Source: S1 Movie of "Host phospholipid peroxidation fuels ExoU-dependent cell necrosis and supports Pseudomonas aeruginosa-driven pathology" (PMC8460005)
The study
The authors examine how ExoU, a phospholipase that the bacterium Pseudomonas aeruginosa injects into host cells, causes host cell necrosis. They use cultured macrophages, other cell types, mice and human bronchial organoids, with drugs that block different cell death pathways.

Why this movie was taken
It belongs to a set of six movies of macrophages that are uninfected, or infected with ExoU-expressing or ExoU-deficient bacteria, each with or without the lipid peroxidation inhibitor ferrostatin-1. This one is the uninfected condition without the inhibitor. The cells are immortalized mouse bone marrow-derived macrophages lacking Nlrc4, a gene needed for one inflammasome response to the bacterium. Single panel: cells in grey (apparently transmitted light), SYTOX green in green. The dye is used to report plasma membrane permeabilization, read as cell death. A time point number is printed at top left; 57 time points, 150 s apart, so about 140 min. No scale bar is given.

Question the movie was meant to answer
Without infection, do the macrophages become SYTOX green positive over the recording and, if so, how many and when, and does their appearance change?

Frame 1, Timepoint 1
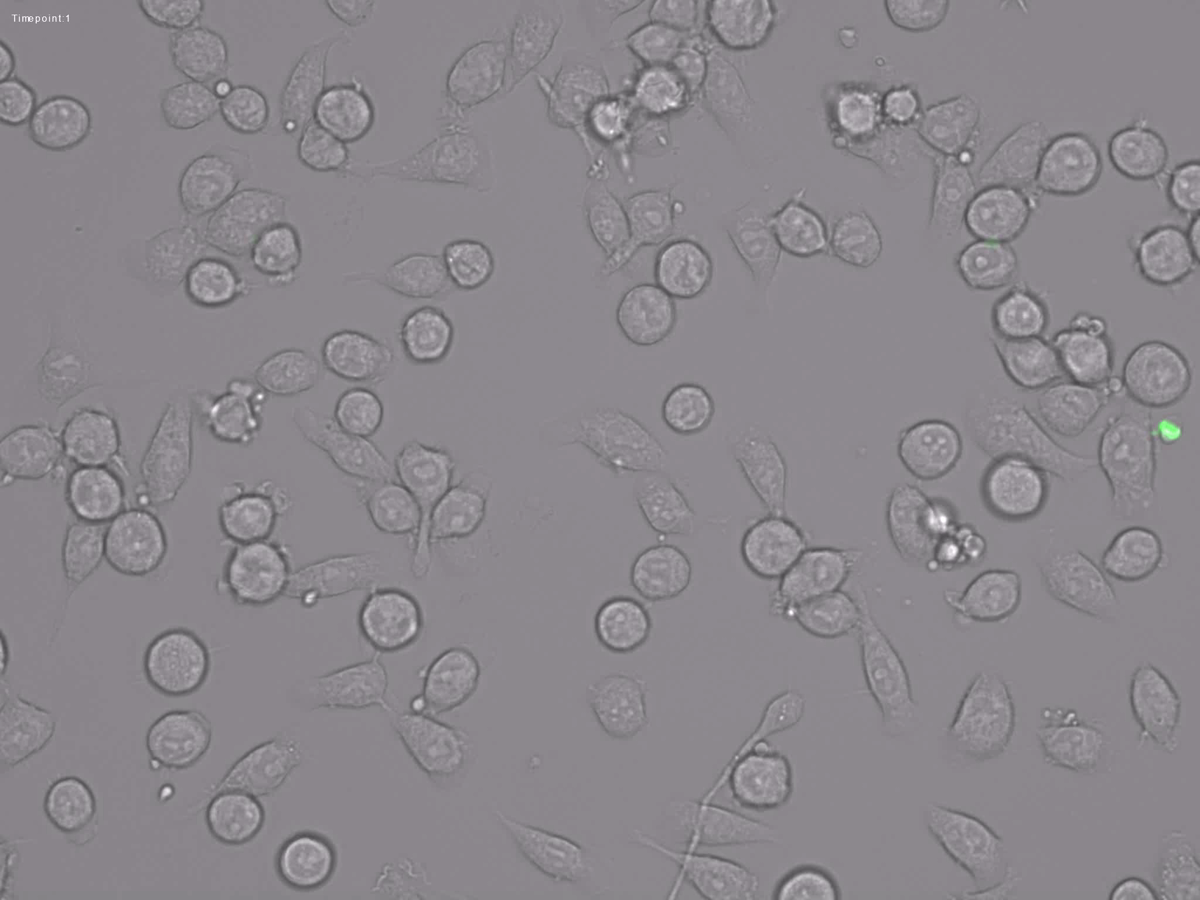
These are immortalized mouse macrophages, adherent phagocytes that crawl, spread and engulf debris while an intact plasma membrane keeps their ion gradients and excludes bulky charged dyes. SYTOX green tests that barrier: it cannot cross a sealed membrane, but once the membrane is permeable it binds nucleic acid and fluoresces, mainly in the nucleus. ExoU would attack the membrane's phospholipids, and ferrostatin-1 would test whether lipid peroxidation contributes to the resulting necrosis. Here neither bacteria nor inhibitor is present, so the movie measures how often these cells die on their own under the imaging conditions. Losing Nlrc4 removes one inflammasome route to pyroptosis, which matters mainly in the infected movies.

At the start the population is almost entirely sealed. Well over a hundred cells exclude the dye, and many show clear nuclei with nucleoli. Some are flat and spindle-shaped with tapering processes, others round and refractile, probably less firmly attached or, in some cases, preparing to divide. A few carry blebs or vesicle clusters yet remain SYTOX-negative, so surface blebbing here does not mean permeabilization. The one strong signal is a compact body beside an elongated macrophage, smaller than a whole cell, probably the nucleus or remnant of a cell that died earlier. A faint spot where two round cells touch may be DNA-containing debris.

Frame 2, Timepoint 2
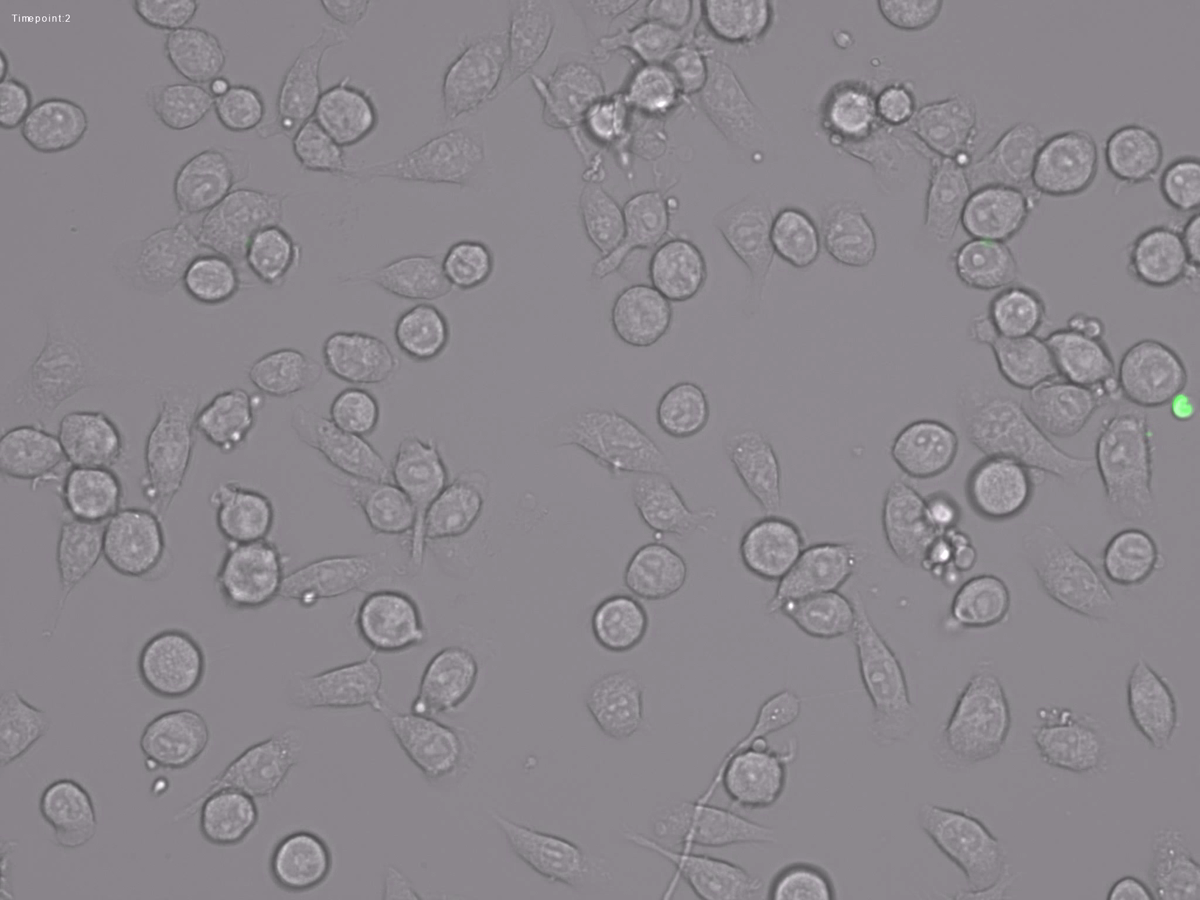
No further macrophage loses its membrane barrier in these 150 s: the living cells still exclude SYTOX, while their cortical actin keeps remodelling their surfaces. Two blebbing macrophages on the left of the population have lost most of their surface vesicles, and one now looks broader and more angular. This supports reading their blebs as reversible bulges, probably retracted by actomyosin, rather than early necrosis. Elsewhere an angular cell draws in its pointed corners and becomes a smooth oval, and a round cell in the right-hand cluster gains a thin bulge at its edge.

The SYTOX-positive body has moved about half a cell diameter, away from the elongated macrophage and up against a large round neighbour that remains dye-free. A small positive speck stays at the elongated cell's margin. This favours a loose remnant of an earlier death, with a DNA-containing fragment stuck to that cell. Whether it drifted or was pulled by the neighbour is unclear, and no engulfment is visible.

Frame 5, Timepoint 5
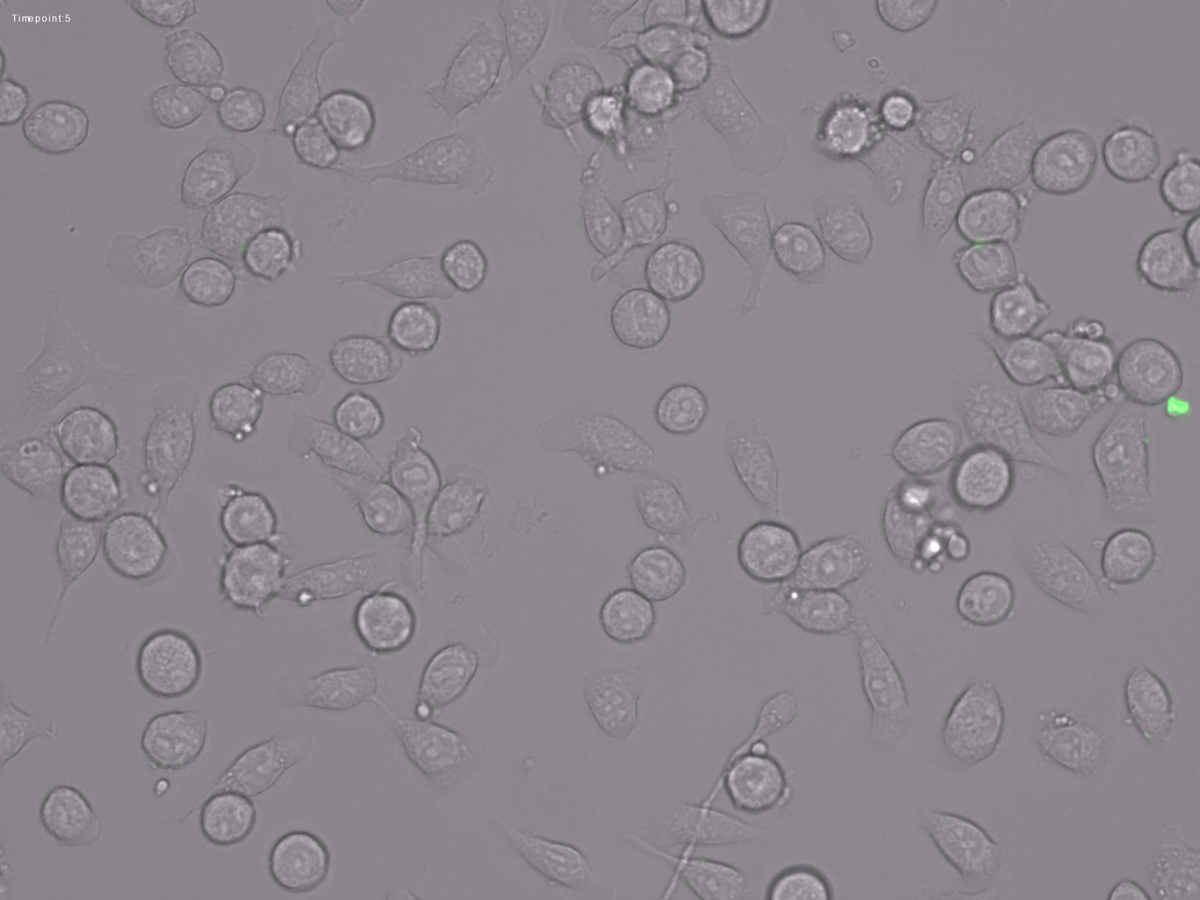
The macrophages keep their membranes sealed through these 450 s while actin remodelling reshapes them; no whole cell takes up SYTOX. In the right-hand chain, one round macrophage pushes out a protrusion, reorients it, then draws it back to a pointed corner, a cycle of minutes that suits actin-driven extension and retraction. A compact, refractile cell near the upper middle flattens and loses its dark rim, and a thin macrophage at the left edge extends broad, pointed lamellae, so adhesion and spreading remain active. Its neighbour below now contains two small round vacuoles, possibly macropinosomes. The angular blebbing cell has rounded up again, and a bright cell at upper right becomes knobbly yet stays dye-free, further separating surface activity from membrane failure.

The SYTOX-positive remnant stays against its large neighbour but changes from rounded to lobed, then angular. A tethered, tumbling or deforming nuclear fragment would explain this; the neighbour shows no visible engulfment cup.

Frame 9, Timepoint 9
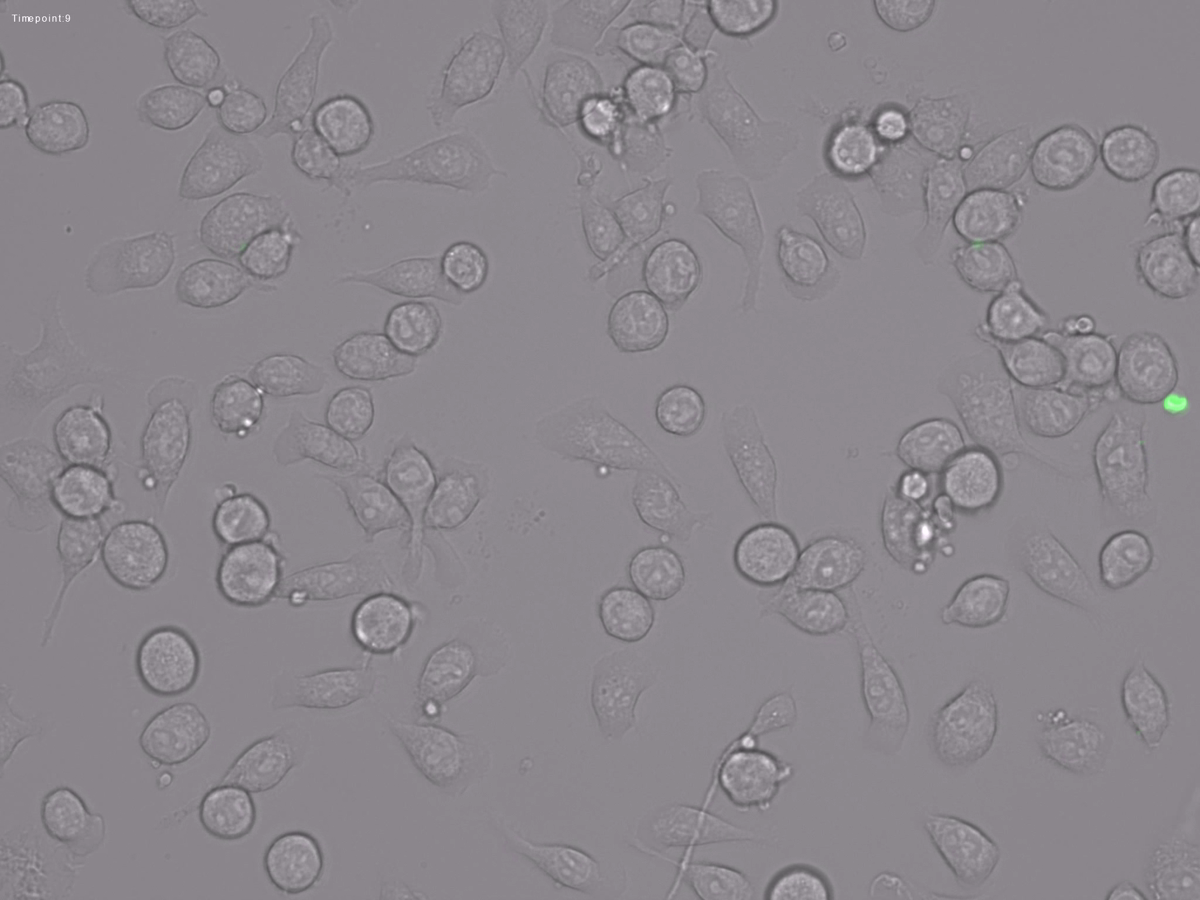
The uninfected macrophages hold their membrane barrier for another 10 minutes while continuing to remodel their shape and adhesion; no additional whole cell becomes SYTOX-positive. A round cell right of centre flattens into a pointed spindle, and another at upper left elongates and extends a process, so rounded cells here can still spread, probably through actin-driven protrusion and new adhesions. In the right-hand chain, the protruding macrophage rounds up and then pushes out a pointed corner again, repeating its earlier cycle. The knobbly cell at upper right stays blebbed for most of the interval, then smooths markedly, adding evidence that its surface activity is reversible.

The two vacuoles in the left-hand macrophage are no longer visible, which fits macropinosomes shrinking or fusing, though a focus shift could hide them. The vesicle-bearing cell rearranges its refractile bodies without dye entry.

The SYTOX-positive remnant becomes more compact but remains bright beside its neighbour, with no visible uptake.

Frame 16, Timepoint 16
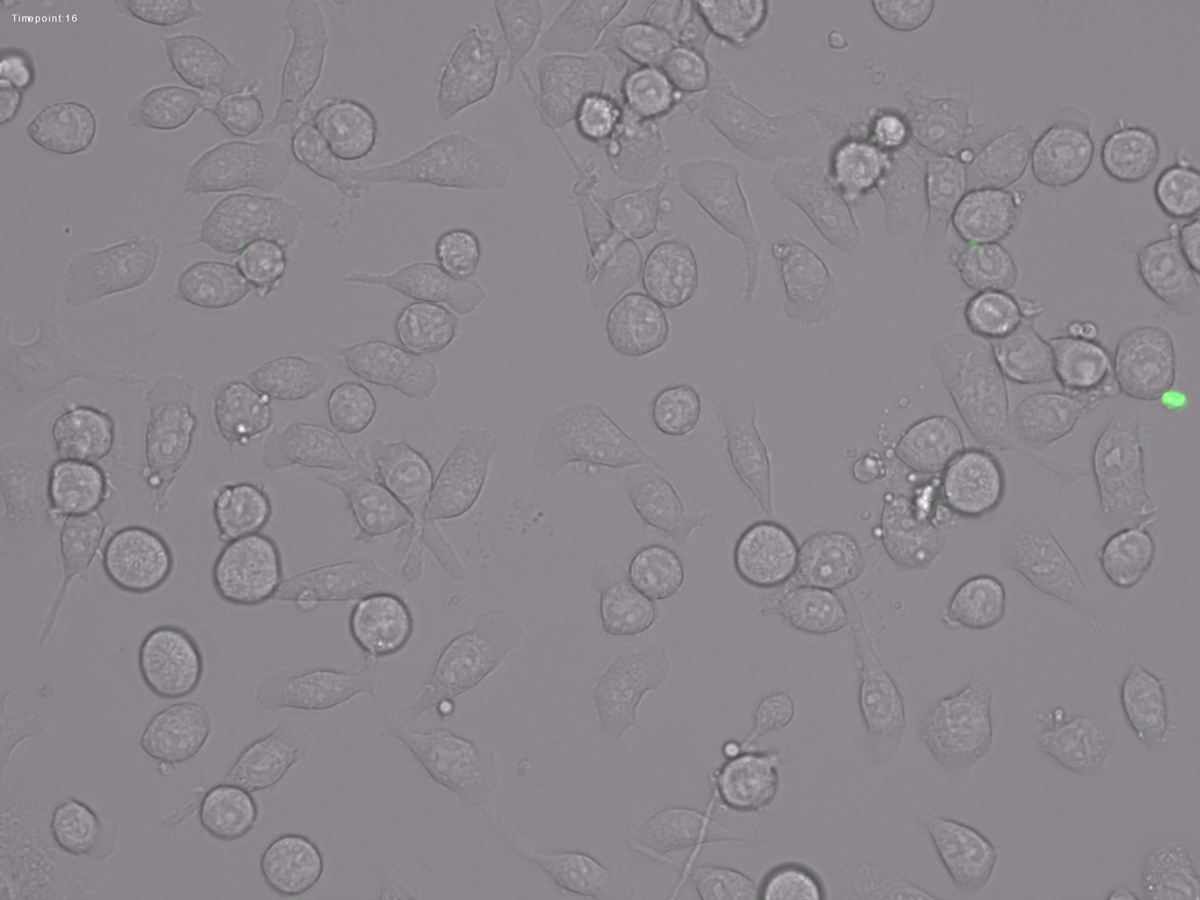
The macrophages keep excluding SYTOX for another 17.5 minutes, but one vesicle-bearing cluster right of centre comes apart. Its round refractile body brightens and then, within about 5 minutes, gives way to a duller, bubbly cluster displaced to the side, with small vesicles scattering nearby; little changes afterward. The fragments stay dye-free, so they are probably sealed, DNA-poor, or both. This would fit apoptotic disassembly of a cell or fragment, though shedding from the adjoining macrophage is possible. That macrophage remains present and SYTOX-negative. My earlier emphasis on harmless blebbing therefore needs a limit: SYTOX exclusion shows no detectable permeabilization but cannot rule out early apoptosis.

Elsewhere, adhesion and cortical remodelling continue. The cycling macrophage in the right-hand chain withdraws its point and stays mostly rounded, while a compact cell near the upper middle spreads a broad lamella. The previously smoothed cell at upper right blebs again at the end. The SYTOX-positive remnant persists beside its neighbour, without visible uptake.

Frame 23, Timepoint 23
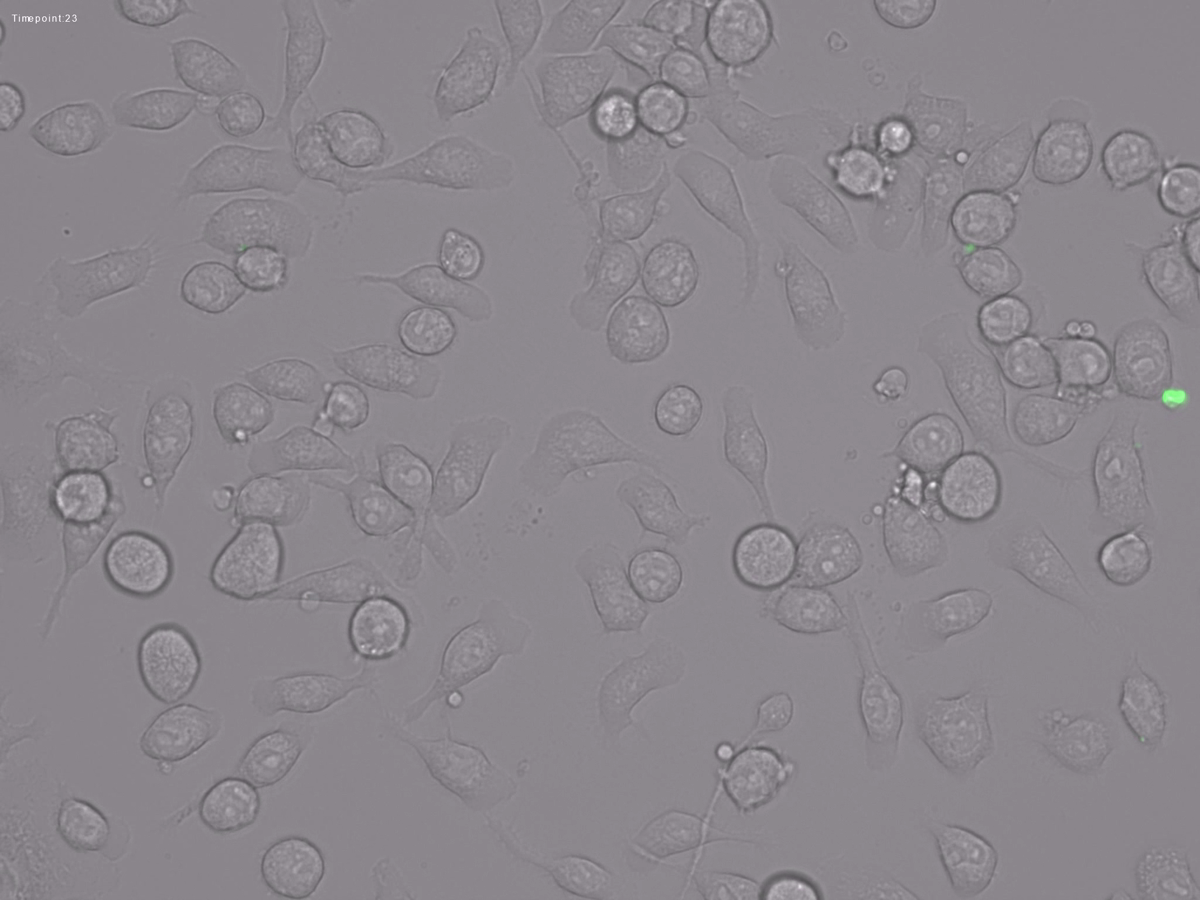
The macrophages keep their membrane barrier for another 17.5 minutes, and no whole cell becomes SYTOX-positive. A faint dye-bound speck marks the contact between a round macrophage and its broad neighbour at upper left; it has been there, barely changed, since the first time points and fills no nucleus, so it is more likely a scrap of extracellular DNA or debris than a permeabilized cell.

Adhesion is shifting toward spreading in several cells. At lower right an oval macrophage elongates into a spindle, while on the left a dark-rimmed round cell flattens and the large one below it becomes pear-shaped. A macrophage at upper left shifts outward and bears fine spikes on the opposite side, probably retraction fibres. By contrast, a round macrophage left of centre, smooth until one time point earlier, puts out its first blebs at the end; its fate is open.

The dye-free bubbly cluster has moved about a cell diameter from its earlier position, mostly within 5 minutes. It is probably loose debris, while the refractile body stays with the adjoining macrophage, without visible engulfment. The blebbing cell at upper right smooths and then blebs again, still sealed.

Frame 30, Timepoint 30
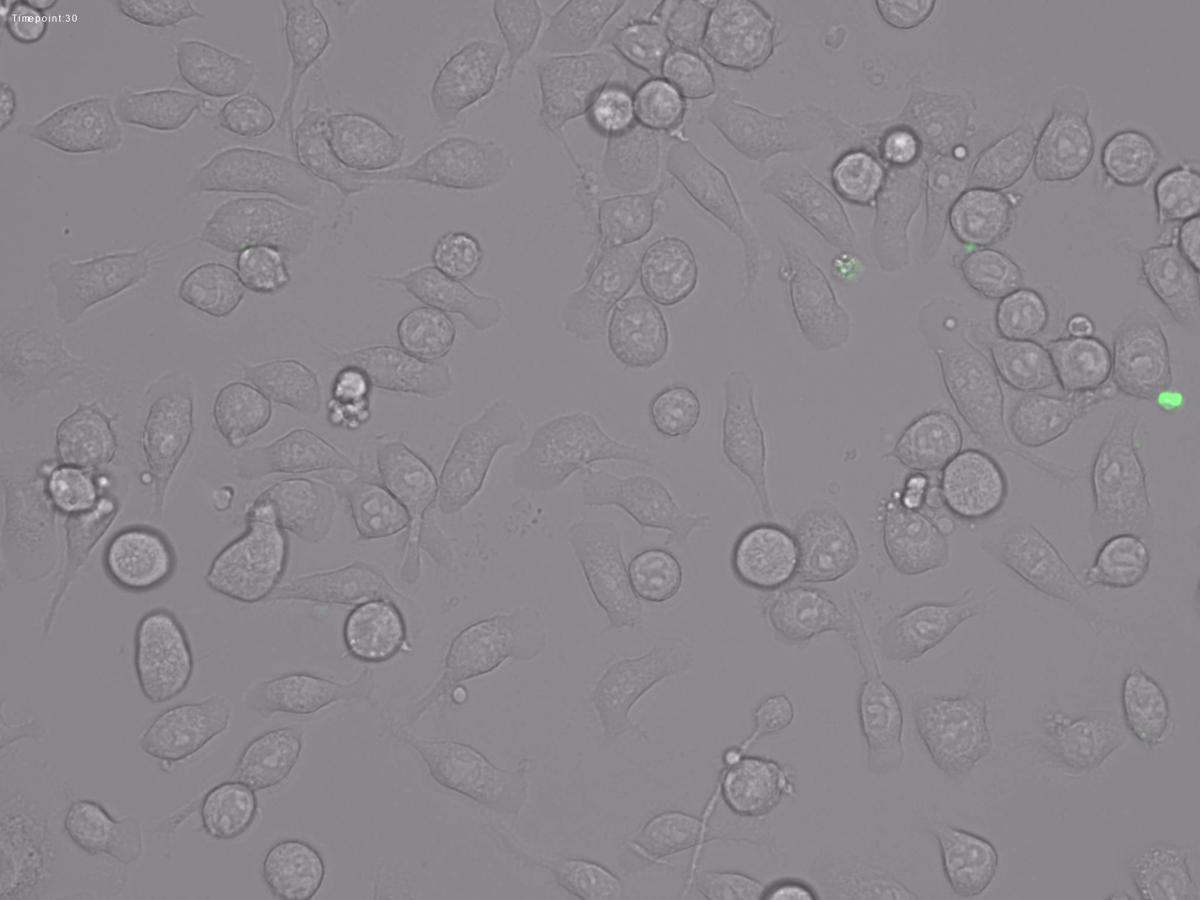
A macrophage left of centre disassembles in a pattern that fits apoptosis, without taking up SYTOX. Within 2.5 minutes its first few blebs become blebbing all over; it contracts into irregular lobes, by about 10 minutes has become refractile bodies, and ends as one bright sphere with a cluster of vesicles. Caspase-driven actomyosin contraction would probably explain this, although caspase activity is not reported here. Unlike the earlier reversible blebbing, this cell has not recovered.

The drifting bubbly cluster moves farther, and its smooth round body collapses into a small granular clump. Dye first shows one time point after the collapse, at about 70 min and at least half an hour after the cluster formed, and has spread by the next. The cluster therefore contains nucleic acid and was probably sealed until now. Delayed leakage fits secondary necrosis of uncleared apoptotic fragments, so it is not a fresh whole-cell death.

A round macrophage at far left begins blebbing at the last time point, still dye-free; its fate is open. The knobbly cell at upper right smooths again, and other cells keep spreading with sealed membranes.

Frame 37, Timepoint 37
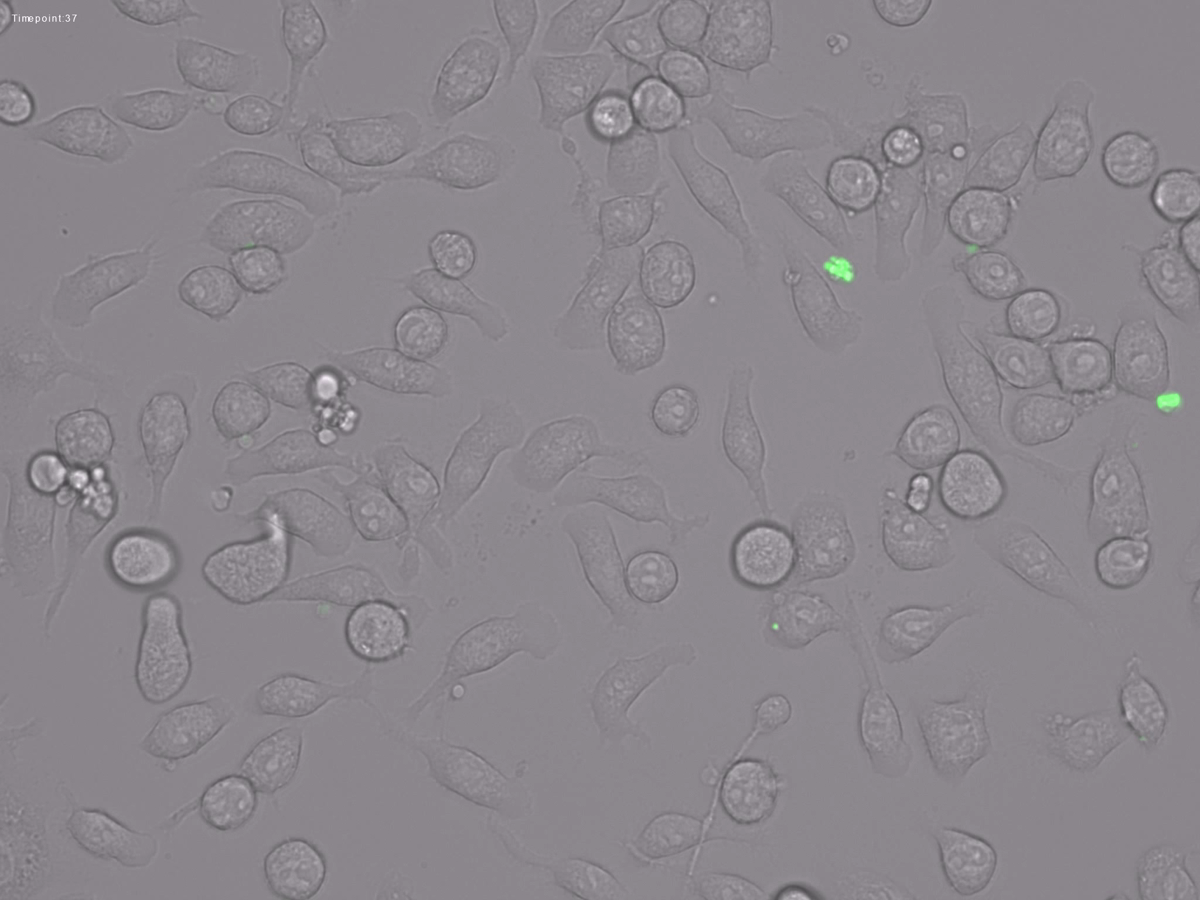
The far-left macrophage left open last time goes on to disassemble, the second such event to fit apoptosis. It blebs more heavily, then within about 7.5 minutes of first blebbing separates into a refractile sphere and a cluster of vesicles, and it does not recover. Both parts stay SYTOX-negative, as do the pieces of the cell that broke up before it, so their membranes are probably still sealed.

The older bubbly cluster shows the later stage. Its dye signal grows from scattered points to nearly the whole cluster over about 12 minutes, then stays bright. Fragments failing one after another, or a gradual rise in leakage and DNA binding, would explain this, and it strengthens the secondary necrosis reading.

A small SYTOX-positive speck appears at the edge of a lower-centre macrophage and persists. The cell's nucleus remains dark to the dye, so this is probably attached DNA debris; uptake cannot be judged. Most other cells stay sealed and keep remodelling, and one left-hand oval cell narrows into a bottle shape.

